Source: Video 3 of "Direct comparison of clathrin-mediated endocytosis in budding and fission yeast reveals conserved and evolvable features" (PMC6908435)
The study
The authors tag endocytic proteins at their own genes in living yeast, count them, and track their fluorescent patches at high frame rate. In fission yeast they also test the parts of WASp (Wsp1) and type I myosin (Myo1) that activate the Arp2/3 complex, which nucleates actin filaments.

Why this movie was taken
It shows Schizosaccharomyces pombe cells with full-length Myo1, the reference for a companion movie of cells whose Myo1 lacks its Arp2/3-activating CA motif. Green is mEGFP-Myo1; red is Fim1-mCherry (fimbrin, an actin filament crosslinker), used as the marker of the endocytic actin network. Single panel, two-colour wide-field imaging at the equatorial plane of cells on an agarose pad, at room temperature. The caption gives 200 ms per image pair and 222 ms between frames, but the printed clock runs from 0 to 49 sec over 137 frames (about 0.36 s per frame), so the exact interval is unsure. No scale bar is visible; camera pixels were 65 nm, if the movie was not rescaled.

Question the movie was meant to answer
Where and when do Myo1 and Fim1 patches appear, move and disappear relative to each other in cells with full-length Myo1?

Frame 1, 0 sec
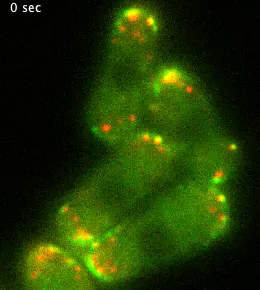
These fission yeast cells are taking up plasma membrane by clathrin-mediated endocytosis, with sites crowded at the cell tips, where interphase cells grow. From other work, clathrin and adaptors prepare a membrane site, then Wsp1 and the type I myosin Myo1 stimulate Arp2/3 to nucleate branched actin. Fimbrin (Fim1) crosslinks these filaments into a network stiff enough to help bend membrane inward against high turgor. Actin assembly, internalization and disassembly together take roughly 20 seconds, so sites at different stages should coexist. Full-length Myo1 retains its membrane-binding, motor and Arp2/3-activating CA regions; this strain is the reference for asking what losing CA does to patch timing and movement.

The population already looks asynchronous. Myo1 lines the tip cortex in spots and arcs, above a diffuse cytoplasmic pool. Some cortical spots carry Myo1 with little Fim1, others carry both, often with Fim1 on the cytoplasmic side, and several Fim1 spots deeper in the cell lack obvious Myo1. This fits Myo1 staying at the membrane while actin-coated vesicles leave, but one frame cannot establish order: the deeper spots could also be sites on cortex above or below focus. Brightest tip clusters probably combine several unresolved sites.

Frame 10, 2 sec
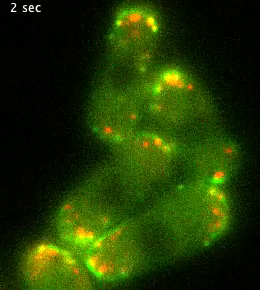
Individual sites now show the order one frame could not: Myo1 declines at the membrane while the Fim1-labelled actin network persists and moves inward. In the right-hand cell, an isolated cortical patch carrying both proteins loses most of its Myo1 within about 2 seconds, and its Fim1 then shifts toward the cytoplasm. At the central cell's tip, one patch does much the same while its neighbour loses Myo1 relative to Fim1. Bleaching is an unlikely cause because Myo1 rises elsewhere over the same interval. This fits Myo1 staying behind and dissociating as the actin-coated membrane internalizes, though scission itself is not visible.

New sites are starting meanwhile. Myo1 gathers farther along the central tip with only modest Fim1, and a faint Myo1 spot without obvious Fim1 appears on the lower cell's side. These may be early sites, but whether Fim1 follows remains to be seen. The dense tip clusters still hide individual lifetimes.

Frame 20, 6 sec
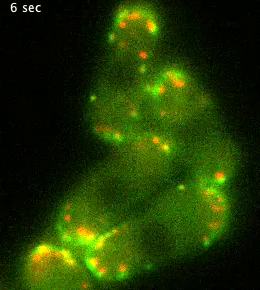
Several sites now answer the question left open earlier: Fim1 does follow Myo1. On the central cell's tip, the site that began rich in Myo1 gains Fim1, and on the lower right cell's flank Fim1 builds at a Myo1 spot already there. This fits Myo1 arriving at the membrane while the actin network is still small, then helping Arp2/3 build filaments that Fim1 crosslinks, though Wsp1 probably contributes too.

Older sites finish. The right-hand cell's internalized Fim1 patch fades within about a second, and a patch at the upper cell's tip loses Myo1 but keeps Fim1. A bright Fim1 patch at that cell's lower end dims and spreads, consistent with actin disassembly, although movement out of focus could contribute.

A new Myo1 spot brightens over about 3 seconds on that cell's outer flank. Fim1 becomes detectable there only about a second after Myo1 and is still well below its Myo1 partner's progress at 6 sec, so actin assembly starts soon after Myo1 arrives. Elsewhere in the cell, Fim1 brightens with little Myo1, possibly a patch drifting into focus.

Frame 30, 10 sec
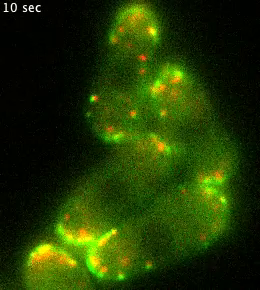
Isolated sites now run through the Myo1-then-Fim1 sequence one by one. At the site that started rich in Myo1 on the upper cell's outer flank, Fim1 more than doubles between 6 and 10 seconds as Myo1 levels off. By 10 seconds its Fim1 sits on the cytoplasmic side while Myo1 stays at the cortex. This side-by-side split is the clearest evidence yet that Myo1 marks the membrane base, while the crosslinked actin network probably carries the invagination or vesicle inward. On the opposite flank, another site changes from mainly Myo1 to almost only Fim1 within roughly 2 seconds. The lower right cell's inner-flank site loses Myo1 and leaves a faint Fim1 remnant about 0.3 µm deeper, consistent with internalization followed by disassembly.

Fim1 also joins the Myo1 spot on that cell's lower flank, and a faint Myo1 spot with barely detectable Fim1 starts below the split site. One patch near the right-hand cell's inner flank, below its tip, shows the reverse, Myo1 rising after Fim1; it may be overlapping sites on cortex outside the focal plane.

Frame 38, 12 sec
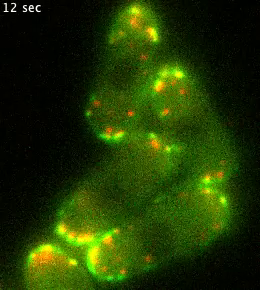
Full-length Myo1 again stays behind while the Fim1-labelled network leaves. At the split site on the upper cell's outer flank, Myo1 drops sharply within about 1 to 2 seconds without leaving the cortex, whereas Fim1 persists, moves deeper and along the flank, then begins to dim. This fits Myo1 unbinding around the onset of inward movement, with crosslinked actin outlasting it around the probable vesicle. The lower right cell repeats this on its lower flank: Fim1 moves inward from a faint Myo1 remnant, while Fim1 builds on the cytoplasmic side of the neighbouring Myo1 spot.

Two Fim1-only patches deeper in the upper cell fade, the dimmer one almost completely, consistent with disassembly or drift out of focus.

The Myo1 spot below the split site brightens while its Fim1 stays weak, so this site builds actin more slowly than its neighbour did. In the right-hand cell, the patch that seemed reversed now gains Fim1 offset from Myo1, so its earlier Fim1 probably belonged to an overlapping, older site.

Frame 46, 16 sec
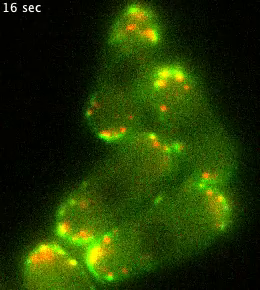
Full-length Myo1 recruitment is again followed by Fim1 assembly, and then Myo1 leaves first. At the spot below the split site on the upper cell's outer flank, Myo1 reached half its peak at about 9 seconds, but Fim1, faint since about 10, strengthens clearly only by 14 to 15. That lag of roughly 5 seconds is longer than the 2 or so seconds at the split site, so Arp2/3-driven filament growth probably proceeds at different rates at neighbouring sites.

The right-hand cell's patch that once seemed reversed now completes the usual order. Its Myo1 largely disappears within about 2 seconds, while Fim1 becomes compact and shifts slightly, supporting the earlier overlap explanation. At the upper cell's lower end, one Fim1 patch pulls inward from fading Myo1 while another builds on Myo1 still at the cortex.

Older Fim1-only patches dim gradually over 2–3 seconds, including the split site's remnant, as expected if cofilin and other factors dismantle the actin, although defocus could contribute. A new Myo1 spot brightens on the lower right cell's inner flank, with only a trace of Fim1.

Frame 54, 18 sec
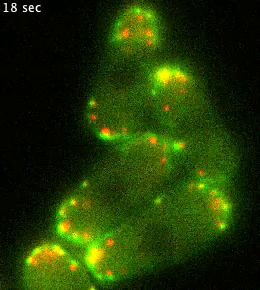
The upper cell's outer flank now gives a nearly complete individual history for full-length Myo1. The spot that began at about 9 seconds, and whose Fim1 strengthened from about 14, loses about two thirds of its Myo1 by 18, just as its Fim1 peaks. The compact Fim1 patch has by then moved about 0.3 µm inside the cortex and along it. Myo1 therefore stays above half its peak for roughly 9 seconds, probably while Arp2/3 builds the network, and Fim1-crosslinked actin outlasts it. Just above, another Myo1 site brightens with Fim1 on its cytoplasmic side, so this cortex is soon reused.

The same handover occurs on the bottom cell's flank and at the central cell's tip, where Myo1 falls while Fim1 persists. At the right-hand cell's tip, a Fim1 patch merges into a brightening cluster, probably unresolved overlap, while an older Fim1 patch dims.

The Myo1 spot on the lower right cell's inner flank peaks and gains Fim1 by 17 to 18 seconds, though only about half as much as brighter flank sites. Another Myo1 spot brightens on the central cell's outer flank.

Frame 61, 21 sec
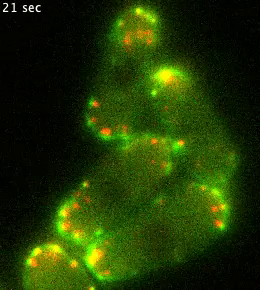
Full-length Myo1 again holds the membrane side of a site while the Fim1-labelled actin network grows away from it. At the upper site on the upper cell's outer flank, Fim1 strengthens and shifts inward over about 2 seconds while Myo1 stays at the cortex and only now begins to dim, as expected as invagination begins. The compact Fim1 patch below fades, probably through actin disassembly, and by about 20 seconds a new Myo1 spot forms on nearby cortex, again suggesting rapid reuse.

Two earlier sites advance. The Myo1 spot on the central cell's outer flank builds Fim1 alongside it. On the lower right cell's inner flank, Myo1 falls as the weak Fim1 patch slips to its cytoplasmic side and dims. That order suggests the site is moving inward with little actin, although drift out of focus remains possible.

In the right-hand cell, Myo1 brightens beside the tip cluster with Fim1 rising behind it, while a deeper Fim1-only patch almost disappears. This simultaneous start and finish argues against bleaching as the main cause.

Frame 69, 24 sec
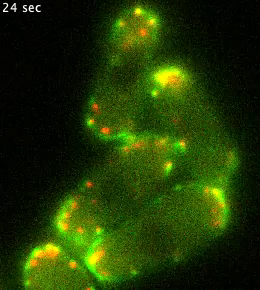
The full-length Myo1 sites keep cycling through recruitment, actin assembly and departure. At the Myo1 spot beside the right-hand cell's tip cluster, Fim1 nearly doubles between 21 and 24 sec while Myo1 holds steady. On the central cell's outer flank, a site carrying both proteins loses more than half its Myo1 within about 2 seconds, and its compact Fim1 patch steps about 0.25 µm inward. This again fits actin-coated membrane leaving a Myo1-marked base.

The upper cell's outer flank confirms the reuse suspected earlier: the new Myo1 spot brightens and picks up its own Fim1 by 23–24 sec, while the older Fim1 patch drifts away along the flank and fades. New actin is therefore probably nucleated there rather than inherited from the departing network.

The lower right cell's weak inner-flank site disappears without ever building a strong Fim1 patch. Its Fim1 stayed offset toward the cytoplasm until it faded, which favours internalization with little actin over a stall, though it may have left the focal plane. Farther along that flank and on the opposite one, faint Myo1 spots with little Fim1 now appear.

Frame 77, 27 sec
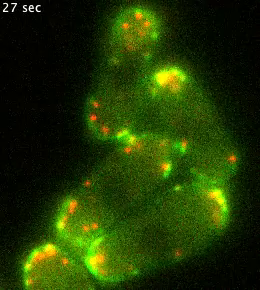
The upper cell's rounded tip shows how consistently full-length Myo1 leaves before the actin network. Three separate sites there begin with both proteins, and within about 3 seconds each loses most of its Myo1, leaving a Fim1 patch slightly deeper in the cell. A new Myo1 spot brightens on the cortex beside them, so these losses are local to each site rather than uniform bleaching. The reused site on that cell's outer flank also hands over: its Myo1, first seen at about 20 sec, is nearly gone by 27, a somewhat shorter stay than at the site before it.

The lower right cell's faint Myo1 spots diverge. On the outer flank, one becomes mostly Fim1, while the inner-flank spot still carries more Myo1 as its Fim1 rises, so the two are at different stages.

At the central cell's lower tip, a site loses Myo1 and its Fim1 patch moves inward, approaching another. In the bottom cell, a Fim1-only patch travels deeper as it shrinks, consistent with an internalized vesicle shedding actin.

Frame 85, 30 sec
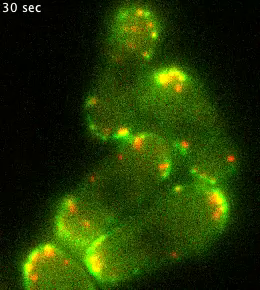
Full-length Myo1 sites turn over fastest at the upper cell's lower end. The middle of its three Fim1-only patches slides along the flank and vanishes within about a second, probably through abrupt actin disassembly or a move out of focus, while the one nearest the central cell fades over about 3 seconds. Faint Myo1 spots form on the same cortex, and the adjoining bright Myo1 site builds Fim1 on its cytoplasmic side.

At the central cell's tip, one site turns mostly Fim1 and shifts inward by 29 sec, while the older patch beside it shrinks as it moves deeper. Another keeps Myo1 at the cortex as its Fim1 steps inward. A Fim1 patch also emerges from the right-hand cell's tip cluster, so the cluster does contain separate, unresolved sites.

The Myo1 spot seen at 27 sec beside the upper cell's rounded tip gains Fim1 by 30. At the lower right cell's inner-flank spot, Fim1 nearly reaches its peak as Myo1 starts to fall, roughly 6 seconds after Fim1 was first detectable. Myo1 spots line up at the right-hand cell's lower end with little Fim1, probably new sites.

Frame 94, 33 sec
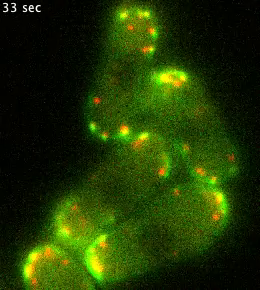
Full-length Myo1 sites that were only beginning at 30 sec are now assembling actin, again with Myo1 first. At the right-hand cell's lower end, the line of Myo1 spots gains Fim1 within about 1–2 seconds. The inner spot then becomes mostly Fim1 while its neighbour still carries both, so adjacent sites run on separate clocks.

Handover is sharpest on the upper cell's outer flank, where a mixed site loses most of its Myo1 by about 33 sec while its Fim1 rises to a peak and the compact patch moves about 0.2 µm inward. At that cell's lower end, Fim1 on the bright site steps into the cytoplasm above Myo1 left at the cortex. The faint spots nearby brighten and gain Fim1.

The lower right cell's inner-flank site loses its Myo1, leaving a dimming Fim1 patch about 0.2 µm deeper, as expected if it has internalized, though defocus remains possible. Older Fim1-only patches along the central cell's outer flank fade almost completely, consistent with actin disassembly.

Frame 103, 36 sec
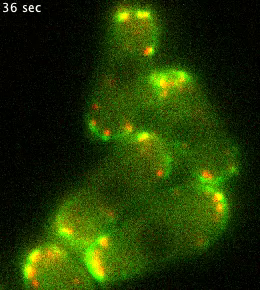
Full-length Myo1 sites at the upper cell's lower end now reach inward movement together. On the bright site, Myo1 drops over about 2 seconds as its Fim1 patch moves farther into the cytoplasm and dims. The two neighbouring Myo1 spots, faint at 30 sec, now have compact Fim1 on their cytoplasmic side while Myo1 stays on the cortex. This fits actin building outward from a Myo1-marked membrane base.

At the right-hand cell's lower end, two Fim1 patches converge until they barely resolve, leaving Myo1 along the cortex. These are probably actin-coated vesicles coming together, although a chance crossing in projection is possible. At its tip, another Fim1 patch emerges below the cluster.

The central cell's tip loses an older Fim1 patch within about 1–2 seconds, while the adjacent Myo1-rich site stays bright, so actin loss there is local. The outer-flank Fim1 patch on the upper cell drifts along the cortex and fades, as disassembly or defocus would produce.

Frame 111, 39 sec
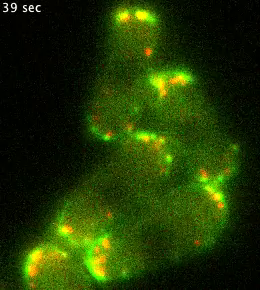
Full-length Myo1 leaves first again at the isolated site on the upper cell's inner flank, near its rounded tip. Myo1 and Fim1 sit side by side at 36 sec. Myo1 is mostly gone by 38, while a compact Fim1 patch stays close to the cortex, so loss of Myo1 need not bring immediate long-range movement. At the rounded tip itself, sites that were separate at 30 sec have packed into two dense clusters rich in both proteins, so endocytosis there is becoming more concentrated.

In the dense cluster at the lower right cell's lower tip, Fim1 resolves into patches on the cytoplasmic side of cortical Myo1, as expected if several networks advance separately.

The upper cell's lower end differs: at one outer site Fim1 fades while a Myo1 arc remains, perhaps from residual Myo1, new recruitment or overlapping sites. At the central cell's tip, Myo1 spreads along the cortex beside a Fim1 patch that first appears deeper and then shifts toward it. That patch probably drifted into focus rather than assembled there. On its flank, a Myo1 spot brightens and picks up Fim1 within about 2 seconds, a new site starting.

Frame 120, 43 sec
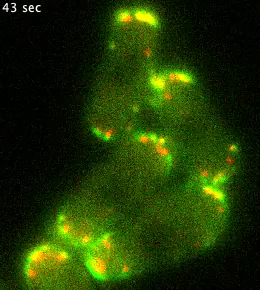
Full-length Myo1 sites that were only beginning at 39 sec now complete their actin networks. The site on the central cell's flank fills with Fim1, which peaks by about 42 sec. By 43 its Fim1 overlaps a neighbouring Fim1 patch, with weakened Myo1 left at the cortex. A faint Myo1 spot on the lower right cell's flank also changes to mostly Fim1 within about 2 seconds, so actin assembly and Myo1 loss can follow closely.

At the central cell's tip, the bright Myo1 site hands over to Fim1. A Fim1 patch separates from the right-hand cell's tip cluster, moves slowly inward and dims, probably an actin-coated vesicle.

The upper cell's inner-flank Fim1 patch dims to about half almost in place, consistent with disassembly or defocus, while a faint Myo1 spot starts on the opposite flank. The Myo1 arc at its lower end strengthens and gains weak Fim1, favouring new recruitment over residual Myo1.

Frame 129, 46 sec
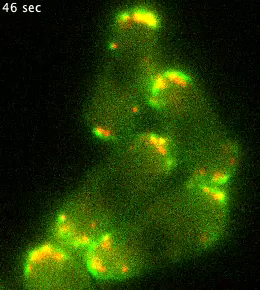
Full-length Myo1 sites keep handing over to actin on the upper cell's flanks. At the Myo1 spot that started on its outer flank, Fim1 rises steadily between 43 and 46 sec while Myo1 holds near its maximum, and by 46 the Fim1 begins to step to the cytoplasmic side of Myo1 still at the cortex. On the inner flank, a weak mixed spot becomes a compact Fim1-only patch within about 2 seconds and barely moves, so Myo1 again leaves without obvious inward travel. At the lower end, Fim1 spreads along the inside of the strengthened Myo1 arc, further supporting new recruitment there.

The right-hand cell shows the last and first stages together. The Fim1 patch that left its tip cluster fades, consistent with actin disassembly or defocus, while Myo1 brightens along nearby cortex. A mixed site on its far flank loses Myo1 and, within about a second, most of its Fim1, as Fim1 builds beside Myo1 at the lower end.

One Fim1 patch at the central cell's tip fades sharply by about 44 sec while its Myo1-rich neighbours persist, so actin loss remains local to each site.

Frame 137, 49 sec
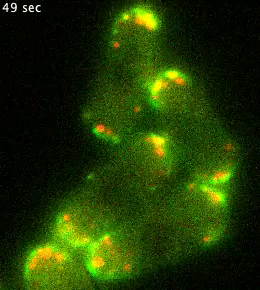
Full-length Myo1 sites finish the movie still cycling in the same order. On the upper cell's outer flank, the site whose Fim1 built up by 46 sec loses more than half its Myo1 over about 3 seconds. Its compact Fim1 patch stays strong about 0.3 µm inside the cortex, while the inner-flank Fim1 patch dims slowly almost in place. A site at the central cell's lower tip likewise goes from mixed to mostly Fim1 by about 47 sec.

At the right-hand cell's tip, a Fim1 patch separates inward from the Myo1 arc as the neighbouring site brightens. At the upper cell's lower end, Fim1 resolves into one strong and one weaker patch on the cytoplasmic side of Myo1, which extends along the cortex. This fits separate actin networks growing from one Myo1-rich region.

A new Myo1-only spot starts on the central cell's outer flank at about 47 sec; the movie ends before showing whether Fim1 follows. For the CA-deletion comparison, the reference pattern is Myo1 first and cortical, with Fim1 later, deeper and longer-lasting.

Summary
Fission yeast take up membrane at cortical sites, mostly near the cell tips, where Arp2/3 builds branched actin that Fim1 crosslinks to help bend membrane inward against turgor. Throughout the 49 seconds, sites at different stages coexisted. At well-isolated sites, full-length Myo1 gathered first as a cortical spot, weak Fim1 joined within about 1 to 2 seconds and built up, Myo1 fell away, and Fim1 outlasted it, usually after stepping 0.2–0.4 µm inward. Myo1 stayed above half its peak for about 6–9 seconds. One site on the central cell's outer flank was followed throughout: Myo1 from about 16 sec, Fim1 at its peak by 23, Myo1 nearly gone by 25, and Fim1 gone by about 31. On the upper cell's outer flank new sites formed repeatedly on nearby cortex. The images appear rescaled to offset bleaching, but Myo1 and Fim1 vanished at single sites while neighbours rose, so bleaching cannot explain those losses. Tip clusters stayed mostly unresolved, and the upper cell's rounded tip packed into dense clusters after about 30 sec. Vesicle scission was not visible, and fading Fim1 could reflect actin disassembly or defocus.

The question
Myo1 appears first and stays at the cortex. Fim1 reaches half its peak about 2 seconds after Myo1 at most of ten isolated sites (range about 1 to 5.5), and peaks about 1.5 to 2 seconds later. Myo1 disappears without travelling inward, while Fim1 persists for several seconds, sometimes moving deeper, and then fades. Earlier work likewise found Myo1 appearing and peaking 1–2 seconds before Fim1 and staying on the membrane (PMC4527290); individual Myo1 molecules exchange within 1–2 seconds (PMC6977972), so the stay is that of the assembly. The movie answers order and position clearly for isolated sites: the upper cell's outer flank shows the spatial split at 10–12 sec and repeats to 27, and the central cell's outer flank agrees at 16–31. Absolute timing remains less sure, because all times follow the printed clock; the caption's interval would shorten them by about 40%, although Fim1 lifetimes of about 15 seconds by the clock fit earlier work better. The companion movie carries the same clock range over the same number of frames, so the two can be compared directly, and any effect of CA needs that movie.

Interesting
1. New Myo1 sites form beside just-finished ones on the upper cell's outer flank (about 9–30 sec). Local lipids or adaptors may favour reuse. Moderately sure of the recurrence, unsure that it exceeds chance; test by comparing tracked site positions with random placement along the cortex, with an adaptor label.

2. Several Fim1 patches travel little after Myo1 leaves: the central outer-flank patch steps about 0.25 µm and then stays for seconds, and one on the upper cell's inner flank (44–49 sec) hardly moves at all. Myo1 loss may therefore not be tightly coupled to long-range movement. Fairly sure of the appearance, but motion along the optical axis could hide travel; test with fast volumetric imaging and a membrane or coat marker.

3. A Myo1 site on the lower right cell's inner flank built only about half the usual Fim1, which still shifted 0.2–0.3 µm to the cytoplasmic side before fading (about 15–23 sec). It may have internalized with little actin. Low confidence, as it could have been partly out of focus; test with Wsp1 and Arp2/3 labels, cargo uptake and three-dimensional tracking.

